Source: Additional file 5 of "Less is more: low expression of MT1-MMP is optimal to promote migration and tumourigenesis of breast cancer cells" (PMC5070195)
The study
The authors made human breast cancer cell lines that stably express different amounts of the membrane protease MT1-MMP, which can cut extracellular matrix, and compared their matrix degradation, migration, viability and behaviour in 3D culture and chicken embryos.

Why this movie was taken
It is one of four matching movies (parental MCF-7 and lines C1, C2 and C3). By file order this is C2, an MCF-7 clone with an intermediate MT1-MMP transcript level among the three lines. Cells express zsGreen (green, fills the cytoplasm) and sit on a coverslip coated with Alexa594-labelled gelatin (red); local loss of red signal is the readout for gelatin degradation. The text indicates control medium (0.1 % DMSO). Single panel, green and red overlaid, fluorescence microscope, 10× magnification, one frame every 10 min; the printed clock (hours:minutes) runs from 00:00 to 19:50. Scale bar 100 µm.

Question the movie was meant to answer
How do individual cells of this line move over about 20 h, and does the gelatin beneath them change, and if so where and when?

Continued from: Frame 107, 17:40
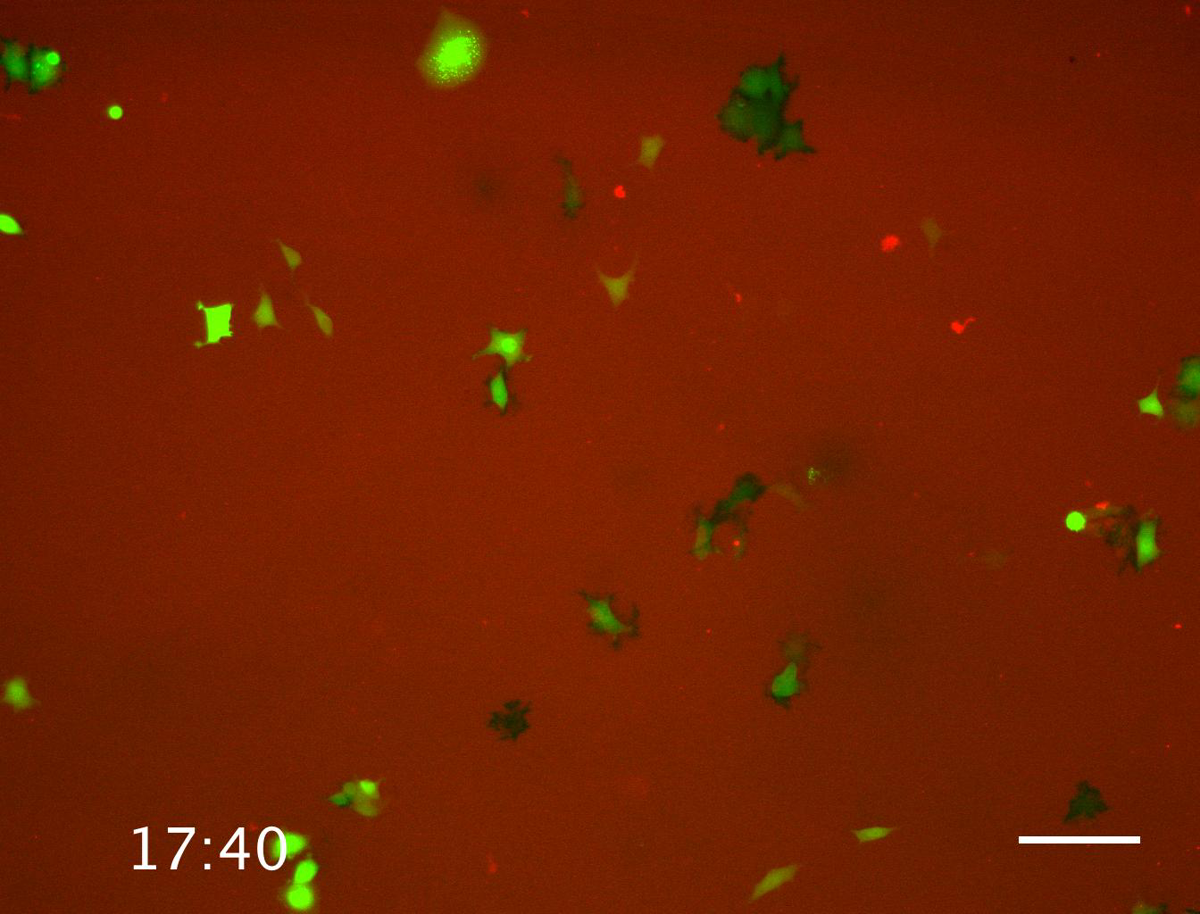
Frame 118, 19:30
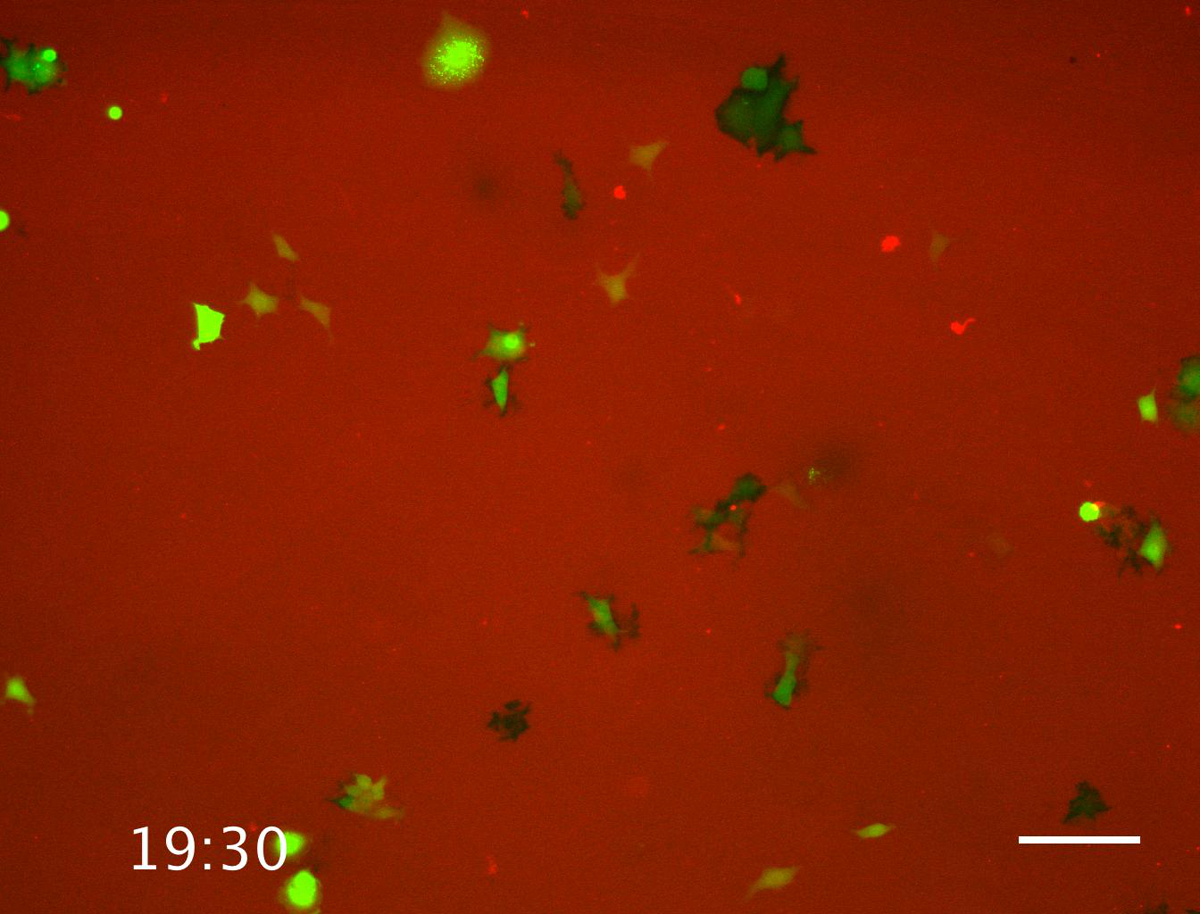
A cell in the top cluster probably divides over gelatin it has already cleared, another sign that digesting cells keep cycling. It gathers into a bright round body by 18:40, appears as two small bodies side by side at 19:10, and forms one broader body by 19:30, perhaps overlapping daughters respreading. The scalloped zone stays dark where this cell has thinned or withdrawn, confirming lost matrix.

In the star zone the two probable daughters separate on their prong: by 19:00 one lies across its upper part and the other spreads between the prongs. The dim cell on the other prong moves toward the old spot, and the gelatin fragment goes with it, about 30 µm in all and fastest after 19:10. Adhesion-based traction could drag gelatin loosened by proteolysis. The cell below the star, compact at 17:40, elongates along its cleared corridor toward a dimmer cell at the far end, reusing cleared matrix.

The central bright cell now cuts faster: loss under it roughly doubles relative to the surrounding gelatin. The dim cell near the top and the right-edge cells also enlarge their marks, and the lower cluster flattens with new darkening at its margin. The field-wide gelatin brightening after 18:40 is illumination. The brightest cell keeps changing shape over intact gelatin, as do the daughters beside it.

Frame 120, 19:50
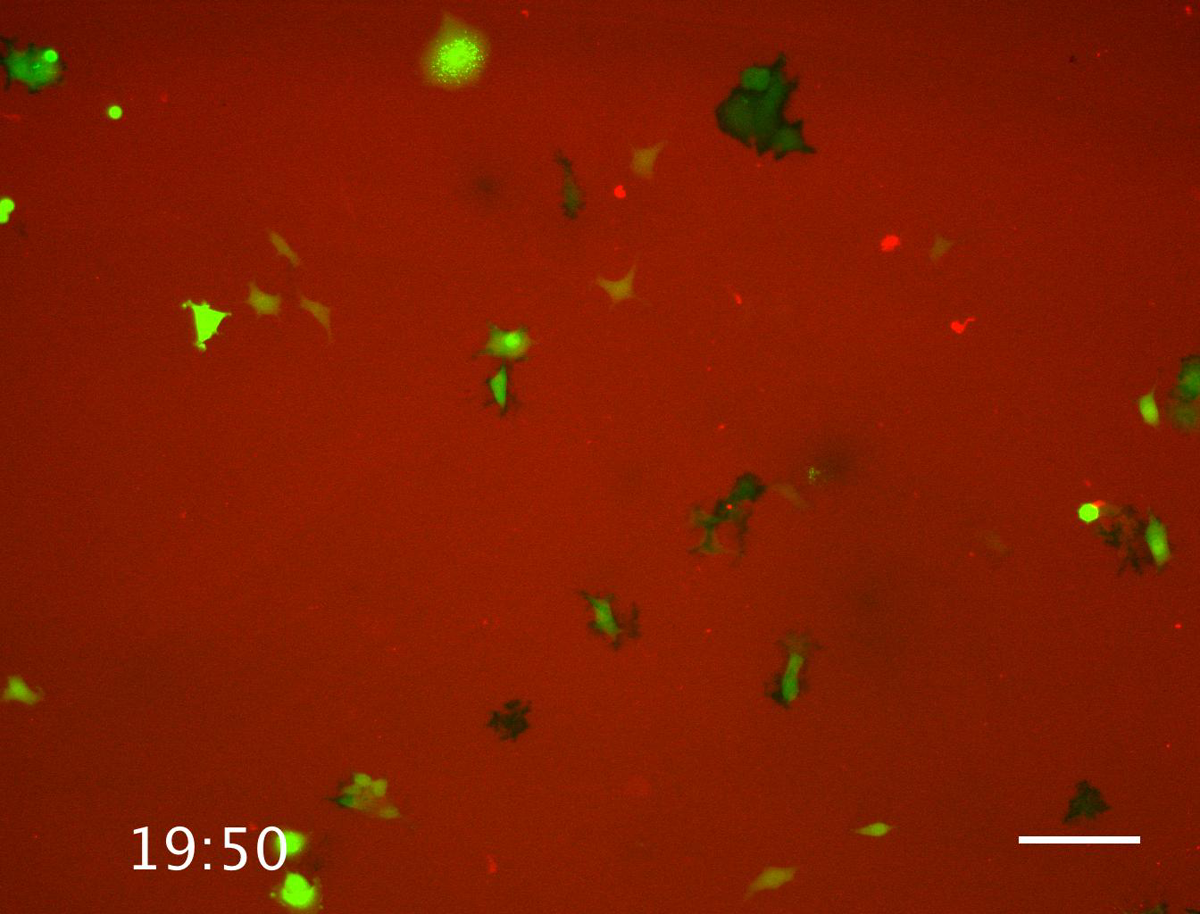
The cells finish the movie still remodelling their adhesions, with no clear new digestion in these 20 min. The brightest cell changes from a square to a three-pointed triangle with swollen tips, probably as contractility pulls its edges in between the adhesions that hold, and its gelatin stays intact. The cell below the star zone draws its body back from its lower end, uncovering a dark footprint. Of the star zone's two probable daughters, the one between the prongs narrows while the other stays spread above it. One rounded cell at lower left becomes lobed with small blebs, from either respreading or early damage. At the left edge a second round body appears against a cell that had been rounded since 18:40, probably by division, though a cell moving into view is possible.

Over 20 h this clone proves heterogeneous: some cells cleared jagged zones at lasting contacts, extending them by slow advance and spreading, while the most mobile and shape-changing neighbours left no visible track and a few slow ones left only faint marks. Differences in surface MT1-MMP could explain this, but zsGreen cannot show it, and no inhibitor was tested here.

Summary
These MCF-7 cells hold the gelatin through adhesions, reshape by protrusion and contraction, and some clear matrix where contact lasts, probably through surface MT1-MMP. Early on (00:00–00:50) many spread, a few detach, and small dark sites appear. By 02:30 jagged, cell-sized losses mark the clusters, the dim star-forming cell, a patch under a very dim lower-right cell and a ring with no detectable zsGreen; one cell starts cutting within about half an hour of settling. Between 05:20 and 09:10 the star zone lengthens from about 40 to 75 µm as one body advances and another stays, and the gelatin darkens after the cell arrives, suggesting that contact time matters. The ring, the lower-right patch and later the star zone level off, but the top cluster, V-shaped, right-hand and central cells keep cutting, so nearly half of all loss comes after 09:10. Other cells, including the brightest on the left, change shape within 10–20 min over intact gelatin, so adhesion turnover alone is not sufficient. Probable divisions occur among non-digesting cells (00:40, 13:50, 14:50), at lower left (06:30) and in digesting zones (top cluster 04:30 and 19:10; star zone 16:40). Cells also appear to pull gelatin aggregates by traction.

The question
Partly answered. Individual cells mostly move tens of micrometres, often reversing or turning in place; the few fast displacements are drift, one of about 770 µm in an hour. The gelatin does change: local losses are visible by 02:30, roughly triple in area between 04:40 and 19:50, and persist where cells withdraw. They lie mainly under cells that stay or advance slowly; most mobile neighbours leave no track. The V-shaped streaks below centre (from 03:20), the star zone's extension and the top cluster's departing cell (03:30–07:30) are the best evidence for cutting with movement. The companion parental movie shows no comparable loss, which supports the engineered MT1-MMP as the cause, but C1 shows about twice this area and C3 none above the same cut-off, so lines differ widely. One field each, without inhibitor, cannot prove the enzyme or rank the lines. The caption of Additional file 7 names this movie as C2.

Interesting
1. Faint cells can digest strongly. The star-forming and lower-right diggers are among the dimmest in zsGreen, the ring has no detectable cell, and the brightest cell never cuts. Low reporter content may go with digestion here, but this is a few cells and zsGreen does not report MT1-MMP. Phase contrast with MT1-MMP and nuclear staining would reveal hidden cells and test the link.

2. Digesting cells mostly remain within or beside their cleared zones, and some move along them (the cells of the star zone and the cell below it, 17:40–19:50). Cleared substrate may retain them, or slow cells may simply cut more. Moderately sure of the pattern, unsure of cause. Track cells on pre-patterned gaps, and on intact gelatin with a metalloprotease inhibitor or catalytically dead MT1-MMP.

3. The clone is mixed: neighbours differ sharply in digestion and in delay, from about half an hour (cell below the star) to many hours (central bright cell), and separated daughters by the brightest cell (14:50–19:50) both leave none. Heritable differences in surface enzyme are possible, but this is one family. Follow lineages with tagged MT1-MMP or live surface labelling, alongside gelatin loss.

